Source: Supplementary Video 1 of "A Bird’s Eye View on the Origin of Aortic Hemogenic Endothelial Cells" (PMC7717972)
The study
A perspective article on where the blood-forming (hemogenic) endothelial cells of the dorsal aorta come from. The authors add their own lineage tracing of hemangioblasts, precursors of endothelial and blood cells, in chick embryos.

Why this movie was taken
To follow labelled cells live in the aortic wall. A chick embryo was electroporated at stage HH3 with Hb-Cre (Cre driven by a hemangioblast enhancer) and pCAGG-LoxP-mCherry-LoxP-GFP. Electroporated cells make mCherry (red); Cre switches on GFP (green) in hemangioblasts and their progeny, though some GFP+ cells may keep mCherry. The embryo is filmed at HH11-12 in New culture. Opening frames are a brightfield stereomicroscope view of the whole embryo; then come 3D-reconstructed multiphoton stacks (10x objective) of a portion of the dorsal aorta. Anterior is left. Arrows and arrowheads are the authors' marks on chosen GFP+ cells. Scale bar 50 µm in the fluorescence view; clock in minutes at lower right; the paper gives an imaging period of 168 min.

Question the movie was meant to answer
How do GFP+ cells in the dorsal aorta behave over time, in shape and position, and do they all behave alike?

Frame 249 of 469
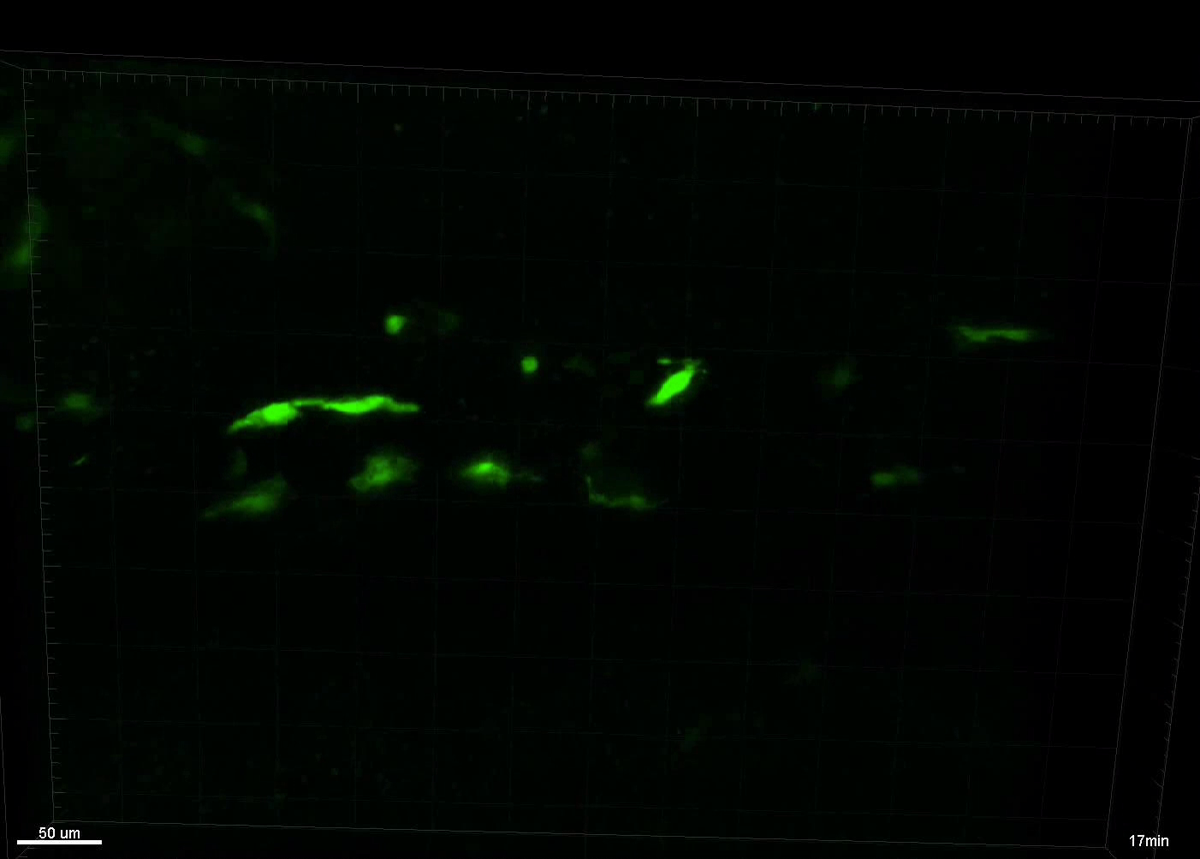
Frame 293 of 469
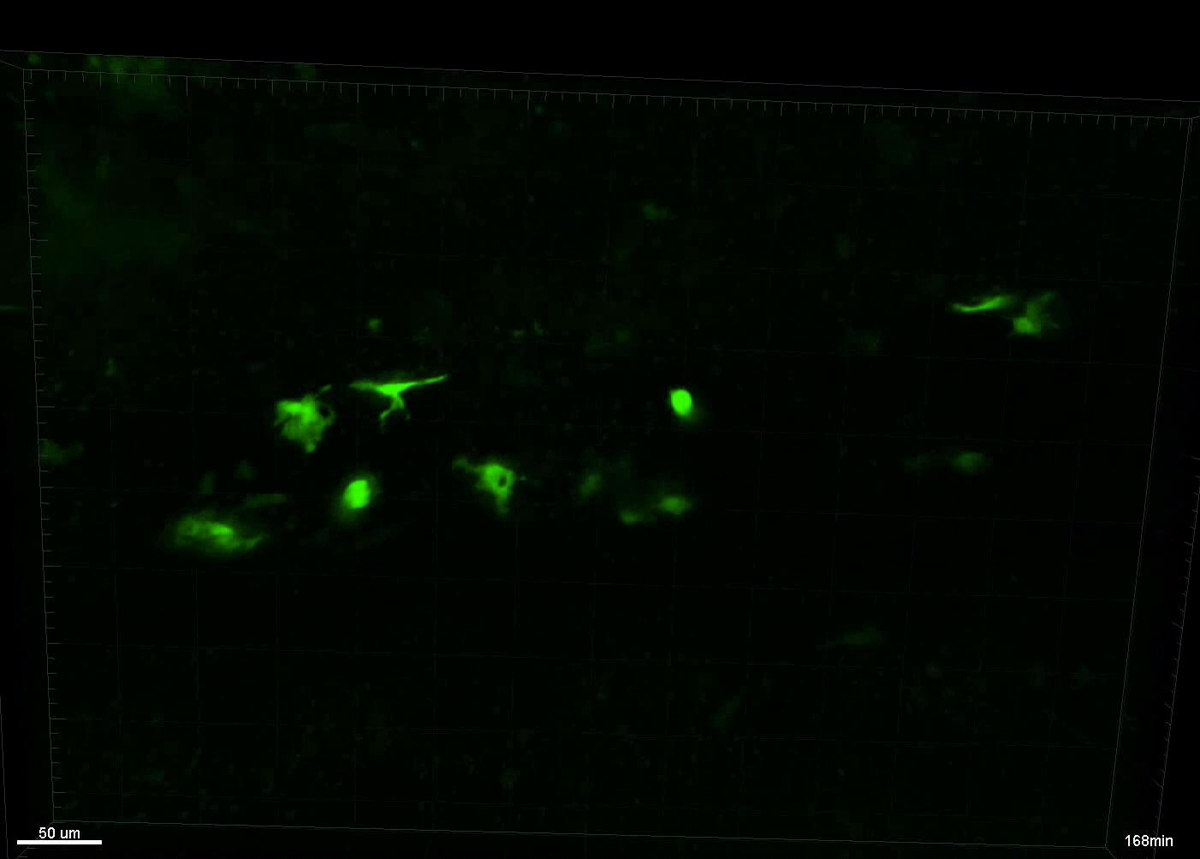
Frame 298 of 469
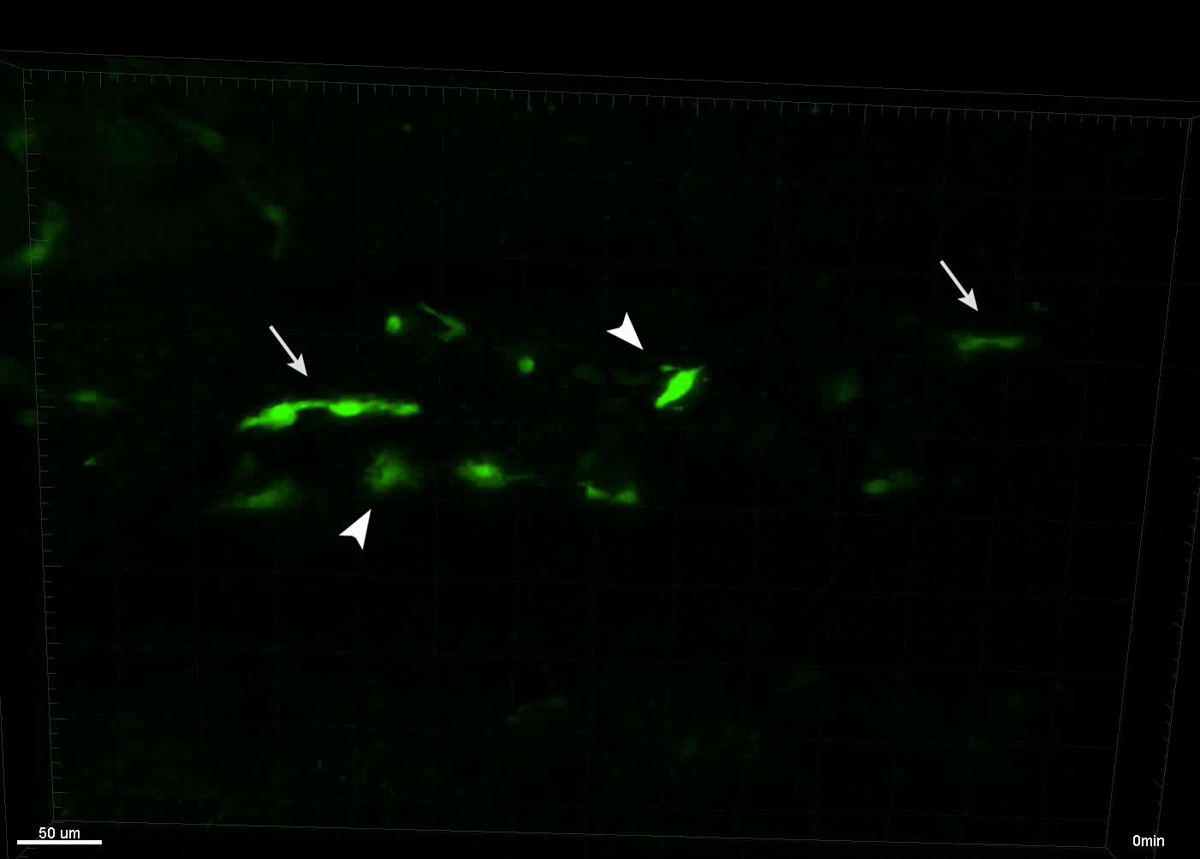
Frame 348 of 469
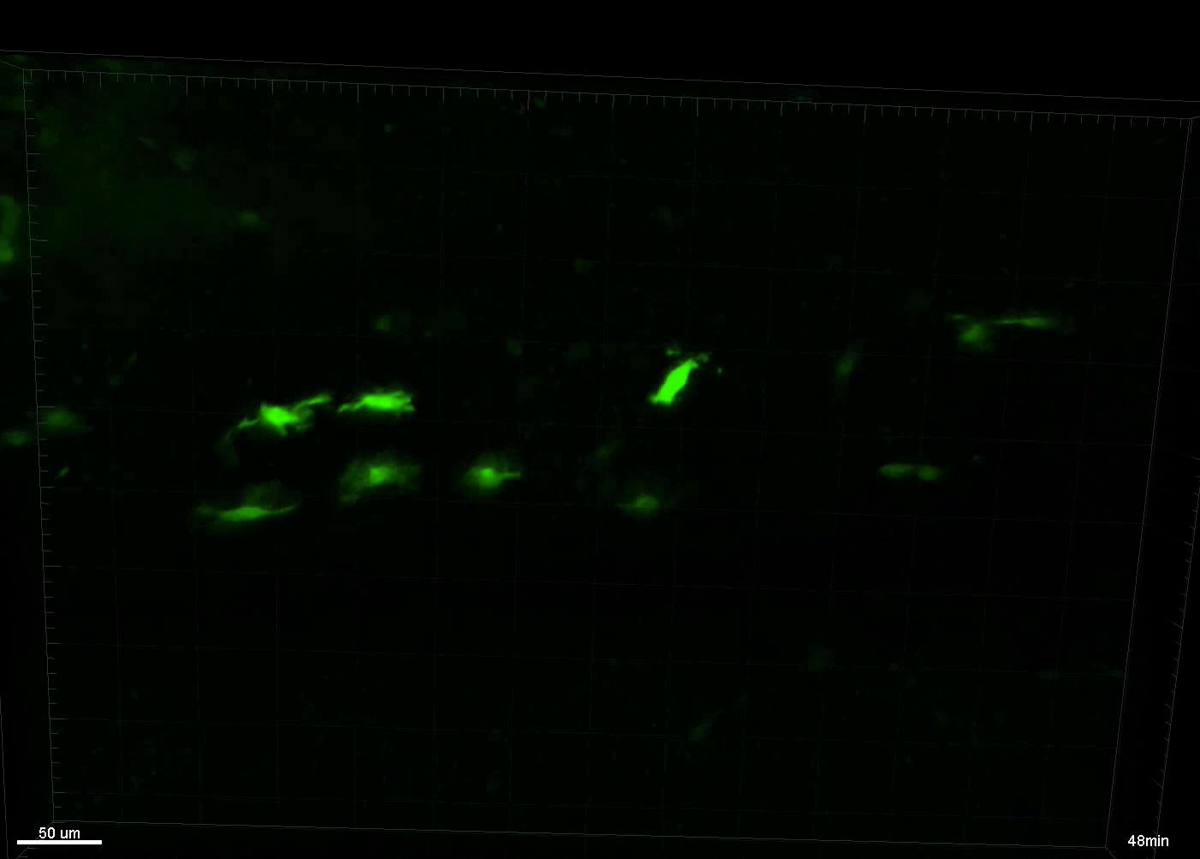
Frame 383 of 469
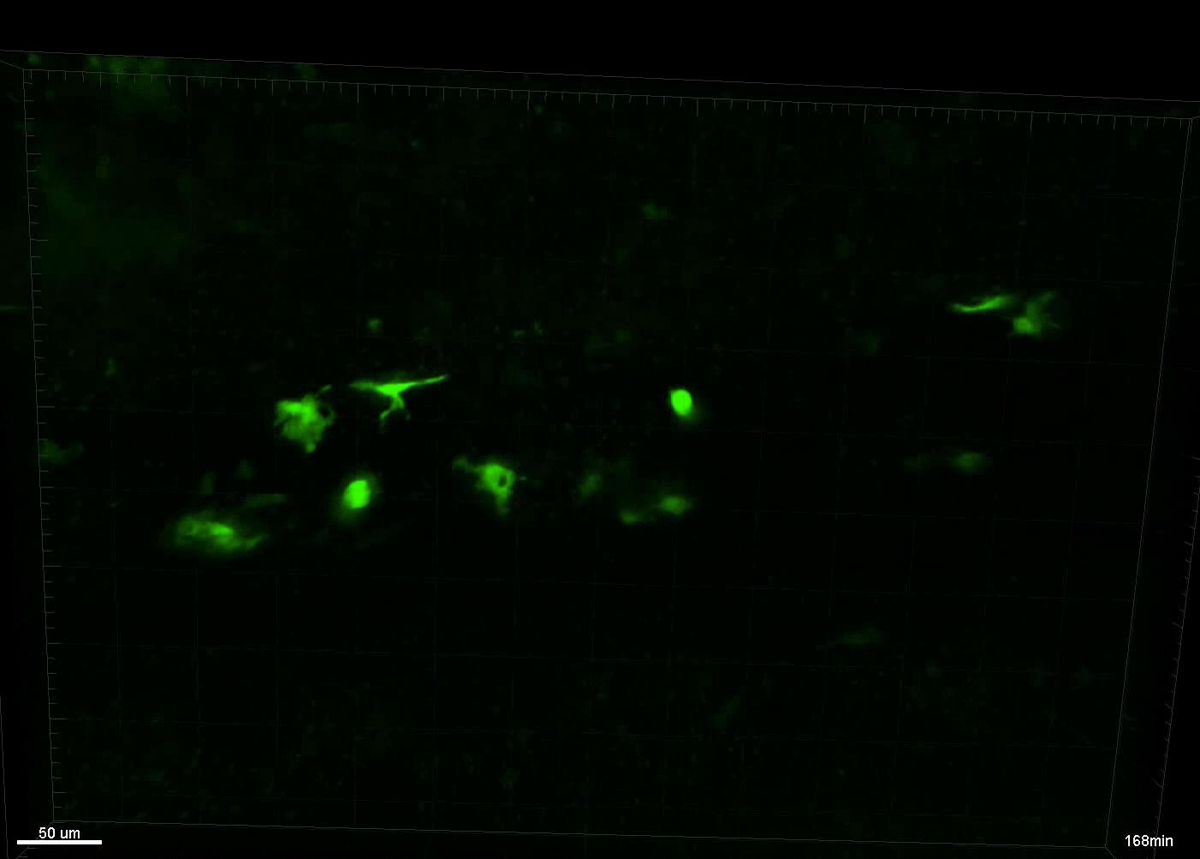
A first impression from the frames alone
Two hemangioblast descendants on opposite sides of the aorta round up within about half an hour and stay compact. Frames: both cells are spread to about 69 min. The lateral spindle collapses by 75 min and the medial cell draws in gradually. Both are round by about 100-103 min and compact to 168 min, while GFP+ neighbours stay spread and protrusive. Knowledge: rounding resembles endothelial-to-hematopoietic transition, but in other chick work aortic clusters appear only from about HH14-15. Inference: this could be an early loss of wall adhesion in a subset, triggered locally by flow onset or a diffusible signal, or it could be slow death, prolonged mitosis or coincidence. The authors chose these cells, so the contrast is probably their own point; the near-coincident timing and contrasting kinetics are the less explained part.

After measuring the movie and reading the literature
Two aortic cells round up, as authors reported
In one living chick embryo, two of two arrowheaded cells in the early aorta wall become and stay round while none of six measured neighbours does, as the authors already report; that the cells are becoming blood is not tested in the movie.

The deciding tests cannot be run on this movie: the two cells carry no blood, death or division marker, the lumen is not labelled, and flow is not altered. Fate and cause are therefore untested.

Flat cells of the early aorta can round up and become blood. Here GFP-labelled hemangioblast descendants are followed in the left dorsal aorta of one chick embryo. The observation holds: 2 of 2 arrowheaded cells are round in every late image at two thresholds, against 0 of 6 measured neighbours. At the loosest threshold the medial cell passes in only 10 of 12 images. The lateral spindle loses its elongation between 69 and 75 min and is a smooth sphere from 93 min. The medial cell draws in from about 44 min, keeps a process to 93 min and is round at 100. Real sampling is 3-7 min because about 20 of 50 steps are duplicates. The contrast with neighbours is less absolute than it looks: medP, medPP and postArrow become nearly round for a moment and then respread. Persistence is the difference.

Close timing does not show a common trigger. Two random times would fall within 7 min with probability 0.08, within 25 min with 0.28, and these cells were selected because they rounded.

The paper already reports the event in text, legend and Figure 1C as endothelial-to-hematopoietic transition, and its stills show the lateral cell rounding first. Runx1+ cells on both sides of the chick aorta at E2 explain opposite walls. I keep that reading at about 55% for these two cells. Against it, CD45+ clusters begin later, at E2.25, and the projection does not demonstrate entry into the lumen: the lateral cell moves about 7 µm inward, but the medial cell moves away from the lumen with its neighbours. The paper's Runx1 section is from another embryo at HH16. Death or light damage is the main rival; neither round body fragments, and neither divides, for over an hour.

What remains beyond the paper is small. Beside the lateral cell a crossbar of GFP stays at the wall after the body rounds, beads and is gone by 148 min. This concerns 1 of 2 cells. Its join to the body is faint, its left blob looks nearly detached from the start, and similar beads lie between two separating cells that do not round. Zebrafish cells keep a narrow foot before release, so a last tether is expected; an abandoned piece was not found in print, at 10% likelihood of being both true and new. Membrane-labelled imaging at higher resolution, followed by Runx1 and caspase staining of the same cells, would decide.

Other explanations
Death, anoikis or light damage, about 20%. For: abrupt collapse in 1 of 2 cells, beaded pieces nearby, transient compaction of several neighbours. Against: 0 of 2 round bodies fragments in over an hour, and neighbours respread. No death marker.

Prolonged or arrested mitosis, about 12%. For: dividing endothelial cells are common in early quail aorta and slow down at mitosis. Against: 0 of 2 divides in 65-75 min. No chromatin label.

Detachment or movement without blood fate, about 11%. For: quail dorsal aortae form by endothelial cell movements at HH6-12. Against: 0 of 2 respreads before 168 min. Later behaviour not filmed.

Projection, focus or rendering artefact, about 2%. Neighbours keep detailed processes in the same images, and the 2-versus-0 contrast holds at 35% and 50% thresholds.

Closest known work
Nearest: PMC7717972 (source, opened): same two cells, same event, same interpretation. Left as new: only the timing measurements and the crossbar remnant in one cell.

PMC5536871 (opened, passages): chick Runx1+ hemogenic cells on both sides of the aortae at E2, clusters from E2.25; fixed tissue, no rounding kinetics.

PMC6105311 (opened, passages): zebrafish EHT live; flat to cup averages 6.5 h (n = 7) and is very variable, contact kept to the end, a narrow foot before release. Similar last tether; different species, slower, exits below the aorta.

PMC11136496 (opened, passages): two zebrafish emergence types, one round to ovoid; defined by polarity, not visible here.

PMC2939056 (opened, passages): quail endothelial divisions unsynchronised; medial and lateral aorta mainly of embryonic and extra-embryonic origin.

PMC5400512 (opened, passages): Hb-enhancer cells tracked live in chick; migration, not aortic rounding, in the passages read.

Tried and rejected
Synchrony as evidence of a trigger: two selected cells, chance 0.08-0.28. In-plane displacement as proof of emergence: shifts are small and only the lateral one is inward. Intensity as a death or mitosis test: saturated. Clock step as resolution: about 20 of 50 steps duplicate. Crossbar connectivity: run, inconclusive. Neighbour transient rounding as a synchronous tissue event: maxima are spread over 34-93 min at the 50% threshold, with later maxima in medA and (at 25% and 35%) postArrow. Small round GFP+ bodies outside the aortic outline were not tracked. Red channel over time is not shown.

